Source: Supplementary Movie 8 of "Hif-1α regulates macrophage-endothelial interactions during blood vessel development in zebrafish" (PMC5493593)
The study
The authors made zebrafish lacking both hif-1α genes (hif-1aa;hif-1ab double mutants, called hif-1α mutants) and ask what this hypoxia-response factor does in macrophages and blood vessels of the embryo, in normal oxygen and under hypoxia-like stress.

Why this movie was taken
It is the mutant half of a pair; the other movie shows a wild-type embryo under the same treatment. The living, anaesthetised hif-1α mutant carries Tg(kdrl:EGFP) (endothelial cells, green) and Tg(mpeg:mCherry) (macrophages, red). DMOG, a hydroxylase inhibitor used to mimic hypoxia, was added from 48 hours post fertilization (hpf); filming starts at 54 hpf. Single panel, lateral view; each frame is a maximal intensity projection of a confocal stack. The methods give 30 min between time points, for at most about 16 h; this movie's exact end time and scale are not stated. Many frames in the file are repeats.

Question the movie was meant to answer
How do blood vessels and macrophages behave over time in a DMOG-treated hif-1α mutant?

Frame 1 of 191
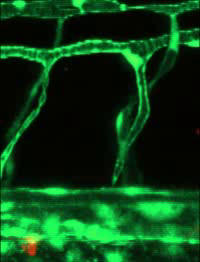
This is the trunk of a living zebrafish embryo, where an already formed vessel network carries blood between the main axial vessels and the dorsal side. kdrl:EGFP marks the endothelial cells. The dorsal aorta and, beneath it, the posterior cardinal vein probably make up the dense ventral band. Intersegmental vessels climb between the muscle segments to the dorsal longitudinal anastomotic vessels; the two horizontal dorsal tubes are probably the left and right members of that pair, and the fainter intersegmental vessels belong to the far side.

In other work, such vessels sprout from the aorta, fuse dorsally and open lumens, then some connect to the vein and the network is remodelled. Here the paired walls flanking a darker core show that several vessels already have lumens, while thick endothelial cell bodies sit at a branch point and along the walls.

Macrophages, marked by mpeg:mCherry, are scarce: one lies against the venous region and a faint signal sits at the field's edge. None touches an intersegmental vessel.

DMOG blocks the hydroxylases that mark Hif-α proteins for destruction, so it normally stabilises Hif-1α. This mutant lacks Hif-1α, so the movie tests which vessel and macrophage responses remain without it, perhaps through Hif-2α. DMOG has already acted for six hours, so this is not an untreated baseline.

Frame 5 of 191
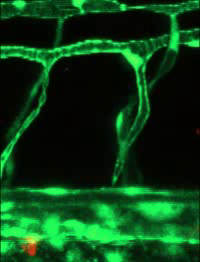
The vessels and macrophages show no biological change here. Every endothelial cell body, lumen wall and branch point keeps its place, and the mpeg:mCherry-positive macrophage beside the venous region keeps the same outline.

These frames are most likely repeats of a single time point. The match therefore can't be read as half-hours of vessel stability, or as evidence that macrophages lacking Hif-1α are immobile. In other work, embryonic macrophages extend and retract processes within minutes, so a real 30-minute step would probably alter this cell's shape even if it stayed put. Whether these vessels and macrophages respond to DMOG without Hif-1α remains open until a new time point appears.

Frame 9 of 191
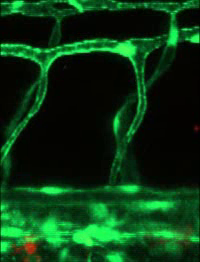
The mutant's vessels are still remodelling under DMOG, with their connections intact. This is the first new time point, probably about 30 minutes on. The near-side intersegmental vessel that was pinched below its dorsal junction now has more evenly spaced walls. The tapered base of its neighbour has become a parallel-walled tube reaching the aorta, and a thin dorsal connection also shows two walls. Lumens are probably widening as blood pressure and flow push the endothelium outward, though a single step can't exclude transient changes in calibre or focus.

The thick endothelial cell body at the branch point has shifted from the intersegmental neck into the dorsal vessel. In other work, endothelial cells move along perfused vessels, often against flow, so this may be such a rearrangement; flow direction isn't visible here.

The ventral macrophage stays beside the vein but is rounder, with faint mpeg:mCherry patches around it, and diffuse signal appears farther along the vein, perhaps a deeper or moving macrophage. None contacts an intersegmental vessel.

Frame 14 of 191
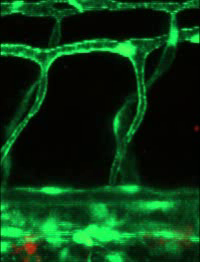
The vessels and macrophages show no new behaviour over this interval. The endothelial cell body at the dorsal branch point, the paired lumen walls of the intersegmental vessels and the round mpeg:mCherry-positive macrophage beside the vein all keep the same shape and place. Even the diffuse macrophage signal farther along the vein is unchanged, so these frames are most likely repeats of the second time point.

The wider lumens and the shifted endothelial cell therefore still rest on a single real step. "Still remodelling" in the last note was too firm: a lasting change in calibre, a passing one, or a cell that later moves back would all look the same so far. The next distinct time point should show whether the lumens stay open and the cell keeps travelling, and whether any macrophage leaves the venous region for an intersegmental vessel.

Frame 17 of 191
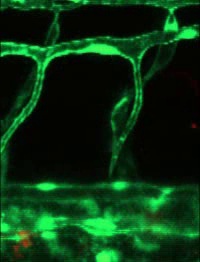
The endothelial cells keep rearranging within connected, open vessels. At this new time point, probably about 30 minutes on, the thick cell body has moved farther from the branch point, to about 40% of the way to the next junction, and stretched along the lower wall of the dorsal vessel. Two steps in the same direction, measured against both junctions, favour migration along the vessel over a passing bulge. The cell body at the upper end of the far-side intersegmental vessel has also changed, from a narrow body into a wedge around a dark core, probably as the cell reshapes around a lumen.

The near-side intersegmental vessels keep paired walls over most of their length, but the base near the aorta tapers again. The earlier widening there was therefore not lasting, and may have reflected focus or fluctuating calibre.

The macrophage beside the vein has gone from round to lobed without leaving, so macrophages lacking Hif-1α can still change shape. A faint, thin mpeg:mCherry process appears dorsally, between the muscle segments beyond the far-side intersegmental vessel, probably from another macrophage. The diffuse signal near the vein has weakened, and no macrophage has reached an intersegmental vessel.

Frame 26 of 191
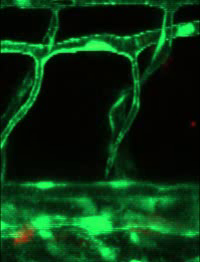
The far-side intersegmental vessel opens where it joins its dorsal vessel, as an endothelial cell slides off the junction. At this new time point, the cell body that formed a wedge below a pinched neck has become a slender spindle lying farther ventrally along one wall, and the neck now shows two separate walls. The cell has probably moved and flattened as the lumen opened, perhaps pushed by blood pressure, though the coarse interval hides the order.

Along the near-side dorsal vessel, the thick cell body stays about 40% of the way to the next junction and becomes shorter, so its migration has paused. An aortic roof cell has flattened from round to spindle-shaped.

The macrophage beside the vein is more compact but has not left. The faint mpeg:mCherry process that lay beyond the far-side intersegmental vessel is gone, and a compact patch now lies against that vessel, below its dorsal junction. One macrophage drawing in toward the vessel would fit, though two different cells would look the same, and a projection can't establish contact.

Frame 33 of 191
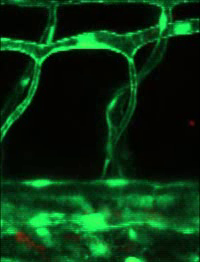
Endothelial cells keep shifting back and forth inside connected vessels. The far-side cell that had slid ventrally is now a compact spindle back at the dorsal junction, so its departure, reported in the last note, was not lasting. The neck keeps two separate walls around it, so its lumen probably doesn't depend on the cell leaving.

In the near-side dorsal vessel, the thick cell body moves beyond the embryo's drift to about midway between the two intersegmental junctions. It now spans from lower to upper wall. It could be wrapping around the side of the tube or bulging across the lumen, which a projection can't separate; the vessel beyond it stays wide, with no sign of collapse.

The macrophage beside the vein has stretched ventrally into a long, slender shape, the clearest sign yet that macrophages lacking Hif-1α stay motile under DMOG. The faint mpeg:mCherry patch by the far-side intersegmental vessel is gone, so any visit was brief, or the patch was not a macrophage.

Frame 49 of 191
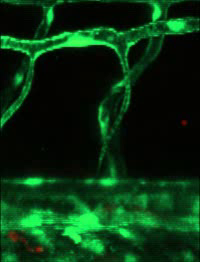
Endothelial cells are shuffling along vessels that stay open, with two new time points, probably about an hour. In the far-side intersegmental vessels, cell bodies move dorsally beyond the embryo's drift. One climbs from the lower neck to the dorsal junction in the first step, then stops. In the curved far-side vessel, one spindle gives way to two cell bodies, one higher and one lower; this could be division or neighbours sliding apart, but no dividing figure is visible.

The thick cell in the near-side dorsal vessel makes no net headway. It collapses to a triangle on the lower wall, then lengthens, so its spanning shape was probably transient bulging or wrapping. Only in the second step does the nearby intersegmental neck flare into an open funnel, though its lower part stays narrow.

The macrophage beside the vein now has mpeg:mCherry concentrated at two ends of a thin, broken bridge: either one stretched cell or two. It still hasn't left. Nearby, a lobed kdrl:EGFP-positive body appears at changing positions, perhaps a motile blood progenitor.

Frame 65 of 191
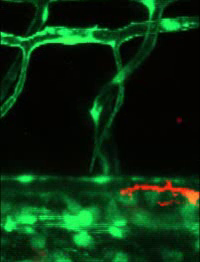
A new mpeg:mCherry-positive macrophage has moved in along the dorsal aorta, showing that macrophages lacking Hif-1α can still make long, branched processes under DMOG. Across two new time points, probably about an hour, it first reaches in from the edge with a thin arm touching the aortic roof. It then extends much farther along the vessel just below the roof, with side branches and a thicker body following. It is probably exploring the vessel's outer surface, but a projection can't tell whether it lies on, beside or inside the aorta. The ventral macrophage fades to a faint patch, so it has probably left or gone deeper.

Endothelial cells keep rearranging. The thick dorsal cell spans its vessel again, then the upper wall beside it thickens and obscures the lumen. The neighbouring neck loses its funnel, so that flare was transient. In the curved far-side vessel the upper cell moves dorsally, mostly in the first step, while the lower one compacts. The lobed kdrl:EGFP-positive body disappears from its place, consistent with a motile cell.

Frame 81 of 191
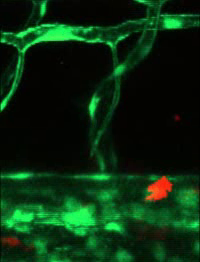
The macrophage on the aorta redirects its leading arm, then pulls itself into a compact body, as a cell sampling its surroundings would. Across two new time points, probably about an hour, the arm first swings from beneath the aortic roof diagonally toward the ventral side while the thick rear stays put. Next the arm is gone and the rear has drawn in, leaving a ragged mass midway between them. This is probably contraction of one cell, so strong shape change doesn't require Hif-1α. It still isn't on an intersegmental vessel.

Clear mpeg:mCherry signal is back in the venous region, where the first macrophage faded, so that cell had probably only dipped out of the imaged depth.

One near-side intersegmental vessel is losing its foothold: its tapered base now ends clearly short of the aortic roof, by about a tenth of the vessel's height, while its dorsal end stays attached. The base was already thin and uneven, so this may be slow detachment or a dim remnant leaving focus. The far-side vessel beside it still reaches the aorta.

The thick dorsal endothelial cell resumes its migration away from its original branch point in the first step, to about 60% of the way to the next junction, then pauses and broadens. At the far-side junction a cell body slides dorsally from the neck, whose walls stay open. Aortic roof cells elongate in the second step.

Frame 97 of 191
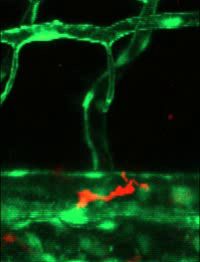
One near-side intersegmental vessel has lost its visible lower half. Across two new time points, probably about an hour, its tapering lower part, already ending short of the aorta, persists through the first step. In the second it disappears, and the tip jumps from near the aorta to about half the vessel's height, leaving a blunt, rounded end with the dorsal junction attached. Loss of so much tube within one step suggests rupture or recoil of a vessel already detaching; rapid pruning or a segment leaving the imaged depth are alternatives. In other work, the aortic end of an intersegmental artery also regresses when the vessel becomes a vein (PMC4401649), but no link to the vein is visible here.

The far-side vessel beside it now shows two well-separated walls down to the aorta. A small endothelial cell body lies on the wall opposite its bright spindle, near the free end; it first appears in the first step.

The macrophage on the aorta first spreads short branches, then stretches along the vessel toward the stretch beneath the lost segment, trailing thin processes, one touching the roof. Faint mpeg:mCherry also appears at the roof to one side of the lost base. Neither visibly reaches the free end, and nothing shows they caused the loss.

The thick dorsal endothelial cell moves on to about 70% of the way to the next junction in the first step, then flattens. A far-side cell moves dorsally.

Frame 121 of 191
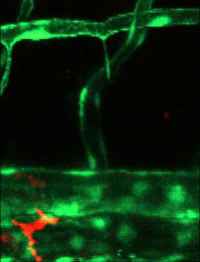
The blunt intersegmental vessel is regressing further, with no visible macrophage contact. Across three new time points, probably about 90 minutes, its closed stump first shortens, from about half to about 37% of the distance between dorsal vessel and aorta, with its lumen still open. In the second step the lumen collapses into a single strand with a thick tip, which changes little in the third. Shortening before collapse fits endothelial cells withdrawing toward the dorsal vessel; in other work some vessels likewise keep a lumen until late in pruning (PMC4401649). That would fit both pruning and a ruptured vessel that isn't repaired. The far-side vessel stays open down to the aorta, with a cell body on each wall, so flow may be favouring it.

Most macrophage signal stays ventral. mpeg:mCherry stretches along the aorta, then splits into a mass farther along and processes curving around a kdrl:EGFP-bright body at the aortic floor, with overlapping signal. This could be inspection or nibbling of a blood-forming or endothelial cell, or projection overlap. A branched macrophage then reaches into the venous region, leaving the bright body smaller but present, and another thin process lies just under the aortic roof.

In the second step, two fainter macrophage-like signals also appear outside this zone: one above the aortic roof, one across the dorsal vessel near the field's edge. Both are gone from those places at the next time point, and neither reached the stump.

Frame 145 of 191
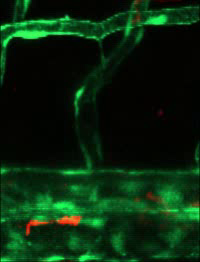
The regressing intersegmental vessel continues to withdraw, still with no macrophage visibly reaching it. Across three new time points, probably about 90 minutes, its strand holds its length in the first step, shortens slightly in the second and most in the third, to a little over a fifth of the distance from dorsal vessel to aorta, when it also thins. This slow, uneven retreat supports endothelial cells being drawn back into the dorsal vessel, although overlap with the far-side vessel hides the exact tip. That far-side vessel stays open down to the aorta. The small cell body opposite its spindle persists for two time points, then fades in the third, so it has flattened, moved or left the imaged depth.

Macrophages lacking Hif-1α keep patrolling the aorta–vein boundary. mpeg:mCherry first stretches beneath the kdrl:EGFP-bright body, then appears as a branched cell farther along, then again as a slender cell beneath the body, with a fainter branched signal remaining farther along. This could be one cell shuttling, but the last time point suggests at least two. The bright body persists, so it hasn't been engulfed whole.

Macrophage signal also returns dorsally: faint mpeg:mCherry appears above the dorsal vessel in the second step and overlaps the far-side vessel's upper end in the third, though contact is uncertain. Another patch shows briefly at mid-trunk height at the field's edge in the second step.

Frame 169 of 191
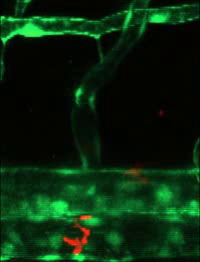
The regressing vessel has almost stopped shortening, while macrophages lacking Hif-1α continue to roam without visibly reaching it. Across three new time points, probably about 90 minutes, its thin strand stays attached to the dorsal vessel at about a fifth of the original height, so withdrawal is not steady. The open far-side vessel widens toward the aorta, by roughly a quarter. The endothelial cell body opposite its spindle, which had faded, reappears in its former place and enlarges in stages while the spindle shortens. Wrapping or sliding of two existing cells, or a return to the imaged depth, explains the pair better than a new division.

One macrophage first branches across the aorta–vein boundary. Next, a compact mpeg:mCherry-positive cell lies at the venous floor, then a branched one spans from there back to the boundary, consistent with one cell shuttling. The bright kdrl:EGFP-positive body survives, while another appears in the vein for one time point, probably a mobile blood cell.

Dorsally, faint mpeg:mCherry runs along the dorsal vessel beside the far-side vessel's upper end and sends a fine process below it, for one time point only. Separate faint signal later reaches the aortic roof. The thick dorsal endothelial cell rounds into a triangle. The neighbouring near-side intersegmental vessel is leaving the field, so its apparent narrowing says nothing about its lumen.

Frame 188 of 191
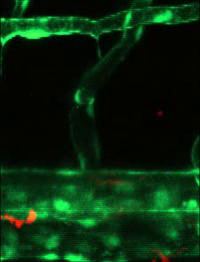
Macrophages lacking Hif-1α are still highly mobile near the movie's end, yet none visibly reaches the regressing vessel. Across two new time points, probably about an hour, the branched mpeg:mCherry-positive cell first shifts its thick body onto the aortic floor. It trails thin processes into the vein and overlaps the kdrl:EGFP-positive body there. It then disappears from that place, while one macrophage lies farther along the aorta–vein boundary and another at the venous floor; which of them is the same cell is unclear. The kdrl:EGFP-positive body survives as a spindle, which argues for passing contact or overlap rather than engulfment. The faint signal at the aortic roof moves just below it, then stretches along the aorta.

The pruned vessel's strand shortens slightly, mostly in the second step, so regression continues slowly. In the open far-side vessel, one paired cell curves into a crescent while its partner elongates ventrally; a faint arc between them supports wrapping around the lumen. The thick dorsal endothelial cell flattens along its wall, mainly in the first step.

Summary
The trunk vessels here are open kdrl:EGFP-positive tubes linking the aorta–vein axis to paired dorsal vessels. Endothelial cells reposition along them, while sparse mpeg:mCherry-positive macrophages patrol mainly ventrally. If steps are 30 minutes, the 24 distinct time points cover about 11.5 h, from 54 to roughly 65–66 hpf.

During the first 3 h the network stayed connected dorsally as endothelial cells shuffled. One near-side intersegmental vessel had a tapering, unsteady base that clearly ended short of the aorta by about 4.5 h. It lost its lower half in one step just before 6 h, shortened with an open lumen, collapsed to a strand by 7 h, and then withdrew slowly and unevenly to about a fifth of its height. The far-side vessel beside it became a wide tube reaching the aorta, consistent with competition for flow.

The first macrophage stayed near the vein, changed shape, faded at 4 h, and signal returned there half an hour later. Branched macrophages explored the aorta–vein boundary until the end.

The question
The movie answers this partly. In this DMOG-treated mutant, the vessels mostly persist and remodel, but one intersegmental vessel is lost and not rebuilt (frames 81, 97, 121 and 188). Macrophages change shape and move (frames 33, 65, 121 and 188), so motility doesn't require Hif-1α. They remain mostly around the aorta and vein. Faint signals appeared dorsally or over far-side vessels (frames 17, 26, 113, 145 and 155), but no sustained contact with an intersegmental vessel was clear, and none was seen at the regressing one.

The wild-type partner under DMOG (Supplementary Movie 7) differs at this point. There, an intersegmental vessel also loses its lower lumen abruptly, but mpeg:mCherry signal lies on the damaged base by the next time point and the base rejoins the aorta a few time points later. After a second break, macrophages gather at the stump, which extends back toward the aorta without visibly rejoining by the end. So the mutant may lack macrophage recruitment or repair rather than macrophage movement. This is one embryo each, without an untreated mutant; coarse sampling and projection also leave brief contacts, and contacts in depth, uncertain.

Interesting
1. *An endothelial cell leaves before the vessel is lost.* The thick cell moves from that vessel's neck to about two-thirds of the way to the next junction, mostly in two bursts, before 1 h and at 4–5.5 h (frames 1, 17, 73 and 89). Emigration could deplete the branch; in other work, venous endothelial cells migrate against flow (PMC6294260). The net movement is fairly certain if this is one cell; the causal link is a guess. Track labelled nuclei with blood flow, then alter flow.

2. *A broken vessel that shrinks instead of regrowing.* The abrupt loss resembles the wild-type breaks, but here no macrophage arrives and the strand withdraws while its neighbour widens (frames 97–188). Failed repair, flow-driven pruning, or normal loss of an aortic link when a vessel becomes a vein (PMC4401649) could each explain it. Loss is clear, its cause is not. Compare frequencies across genotypes, with and without DMOG, and after macrophage depletion; image every few minutes.

3. *Macrophages revisit a kdrl:EGFP-bright body at the aortic floor.* It survives repeated overlap (frames 121–188). In other work, macrophages between aorta and vein degrade matrix around blood stem cells and help them leave (PMC8115330), so this could be such an encounter. Confidence is low, given projection overlap. Add a blood stem cell reporter and examine single optical planes.

